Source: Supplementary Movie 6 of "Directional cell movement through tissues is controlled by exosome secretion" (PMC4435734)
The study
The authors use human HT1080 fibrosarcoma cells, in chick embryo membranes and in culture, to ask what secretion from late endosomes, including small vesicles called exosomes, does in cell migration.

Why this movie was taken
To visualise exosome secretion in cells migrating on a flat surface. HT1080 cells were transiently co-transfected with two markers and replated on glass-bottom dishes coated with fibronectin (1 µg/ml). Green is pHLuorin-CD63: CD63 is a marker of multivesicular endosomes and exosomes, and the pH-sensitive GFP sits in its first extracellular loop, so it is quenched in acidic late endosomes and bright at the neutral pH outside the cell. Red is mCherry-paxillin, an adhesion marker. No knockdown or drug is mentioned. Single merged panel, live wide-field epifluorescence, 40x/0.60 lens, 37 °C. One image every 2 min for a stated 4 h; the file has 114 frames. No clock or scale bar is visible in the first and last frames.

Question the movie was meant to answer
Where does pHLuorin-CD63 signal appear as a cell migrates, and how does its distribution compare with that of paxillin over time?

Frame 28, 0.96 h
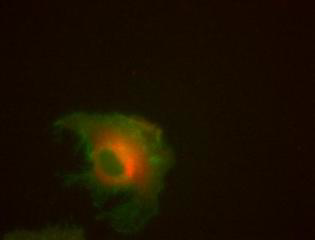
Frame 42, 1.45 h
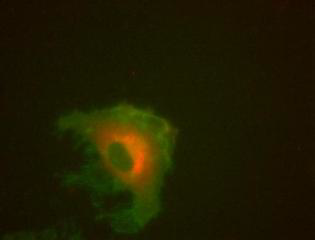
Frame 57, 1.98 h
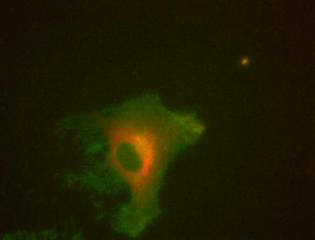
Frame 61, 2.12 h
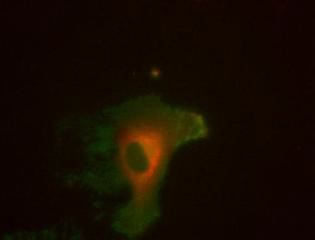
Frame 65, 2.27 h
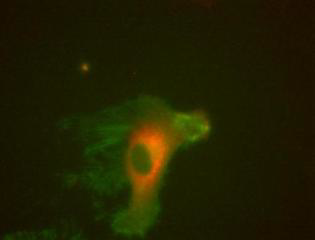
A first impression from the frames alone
A lasting CD63-positive, paxillin-free footprint that keeps the cell's former outline. Frames: as paxillin-rich cytoplasm withdraws, pHLuorin-CD63 fibres, mesh and a foot outline stay fixed to the substrate, some from about 1 h and most from about 2 h to the end, with no obvious decay. The receding neighbour leaves similar speckled or fibrous signal, so this is not one cell's accident. Knowledge: pHLuorin is bright at neutral pH, so the material is at or outside the cell surface; retraction fibres, membrane footprints, migrasomes and deposited exosomes can all carry CD63. Inference: exosomes are probably part of it, in unknown proportion. The trail covers a larger area and lasts far longer than the flashes at the front, so it may be the larger extracellular CD63 pool.

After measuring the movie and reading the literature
Cell leaves a lasting CD63-marked outline behind
A crawling cancer cell leaves a glowing imprint on the dish in the shape it once covered; this is real, but it is what the authors show this movie for, and their 2020 paper tested what such imprints are made of.

As this HT1080 cell crawls away it leaves a CD63-labelled imprint of the ground it covered. The paxillin-poor green area grows from about 2,700 to 8,600 pixels, nearly all on ground the cell once occupied, and 72% of vacated ground is still green at the end. Paxillin there is close to zero. The neighbour at the field edge does the same, so 2 of 2 cells here, plus one cell in Movie 7.

Two parts of the first reader's account need narrowing. The fan and neck fibres, still tied to the cell, rearrange until late. And the trail does fade: pixels vacated in the second half hour lose 21-26% over 66 minutes, even far from the cell, while the cell stays constant. Bleaching of unreplenished material may contribute. The spots and fibres do not weaken, so a diffuse part is lost and a structured part stays.

What is it made of? The tests that would decide (membrane marker, knockdown, electron microscopy) cannot be run on these movies, so composition is untested here. Green falls smoothly from thin-lamella brightness to trail brightness for most vacated ground, and taut fibres join the foot to the cell; left-behind membrane would do both. Deposited exosomes would also fit. A mixture is the best-supported reading.

The source paper makes this its headline for the movie. Fig. 6b shows this same cell and trail, phase contrast shows no cell body over it, and the text argues for exosomes over torn membrane. Its Rab27a figure loses surface CD63 too and measures no trail. The same group's 2020 paper found such deposits CaaX-negative, reduced by Rab27a knockdown, and made of 80-160 nm vesicles in linear trails and/or on retraction fibres. Applying that to this cell is inference.

One detail I did not find described: the tail foot emptied, refilled within its footprint and emptied again. Of 956 re-occupied pixels 953 lay on the earlier footprint, and 3 of about 2,100 untouched pixels nearby were entered. Against a strict boundary, the green outline was 245 pixels larger while occupied, which blur may explain. It is one event in one cell, with fibres that could guide the refilling, and it resembles reported pathfinding and footprint memory. The finding is real but already the source paper's own result, so I score it low.

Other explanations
(1) Surface membrane (retraction fibres or a ventral sheet) is the larger share in this cell: about 30% (a subcase of the mixture, so not additive). For: fibre geometry, near-lamella brightness on departure, no clear increase after a second visit. Against: CaaX-negative, Rab27a-dependent deposits in 2020. The 2015 supplement's Rab27a test does not separate the two: knockdown also removes CD63 from the cell surface, and no trail is measured there.
(2) Migrasomes as the main component: 5% or less. Rare migrasome-like pouches in 2020 did not appear fluorescent; the movie's resolution cannot exclude some.
(3) Thin attached lamella with undetectable paxillin: about 10% for the foot, under 3% for the mesh. Phase at 1.2 h shows only a narrow tail where the green foot is broad.
(4) Artefact (drift, ghosting, scaling): under 2% for the footprint. A fixed speck shows no drift; the source figure shows the same trail. Scaling and bleaching do limit the decay numbers.

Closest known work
PMC4435734 (source, opened): same cell, observation and claim; no trail time course found.
PMC7190671 (opened; Sung 2020), nearest other: same cell type, improved probe; CaaX-negative deposits, Rab27a dependence, correlative SEM, 85% of deposits immotile with reorganisation by retraction fibres, and pathfinding over deposits (186 cells in 2D). Left as new here: only the time course (partial fading) and one tail emptying, refilling and emptying within its own imprint, not found in the passages read.
PMC8257581 (opened, passages): MDCK footprints on patterned fibronectin bias cells to visited ground; no CD63 in the passages read.
PMC10431708 (opened, passages): fibroblast retraction-fibre tracks stable for days that guide cancer cells; membrane tubules.
PMC9091308 (opened, passages): CD9- and hyaluronan-positive trails followed by breast cancer cells.
PMC9950420, PMC11081009 (not opened; search openings only): migrasomes on retraction fibres.

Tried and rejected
Accumulation test: foot-left green 19.2, 24.5, 26.6 after the first emptying and 20.7, 21.2, 23.0 after the second: no increase, but cell haze and scaling make it too weak to apportion exosomes and membrane.
Texture memory in the foot across re-entry: r=0.61-0.62 against shifted controls up to 0.41-0.48; the edge contributes, so not decisive.
Other re-entry: only one other region, 141 px at the upper-left tip (frames about 21-46); too small and not tested against a control. A separate window count (frames 67-72, y>180) gave 151 previously red and 40 never-red px; a check shows the tail-zone never-red pixels of frames 41-78 (65 px) were all green beforehand.
'Larger pool than the front flashes': trail sum about 160,000 against 8,000 bright excess in the cell at frame 114. The excess cut is arbitrary and does not isolate flashes, and a trail is cumulative, so this supports a large standing pool but says nothing about release rate or origin.
My first-draft suggestion that fading cell haze might explain the decline is dropped as a full explanation. No absolute half-life claimed.

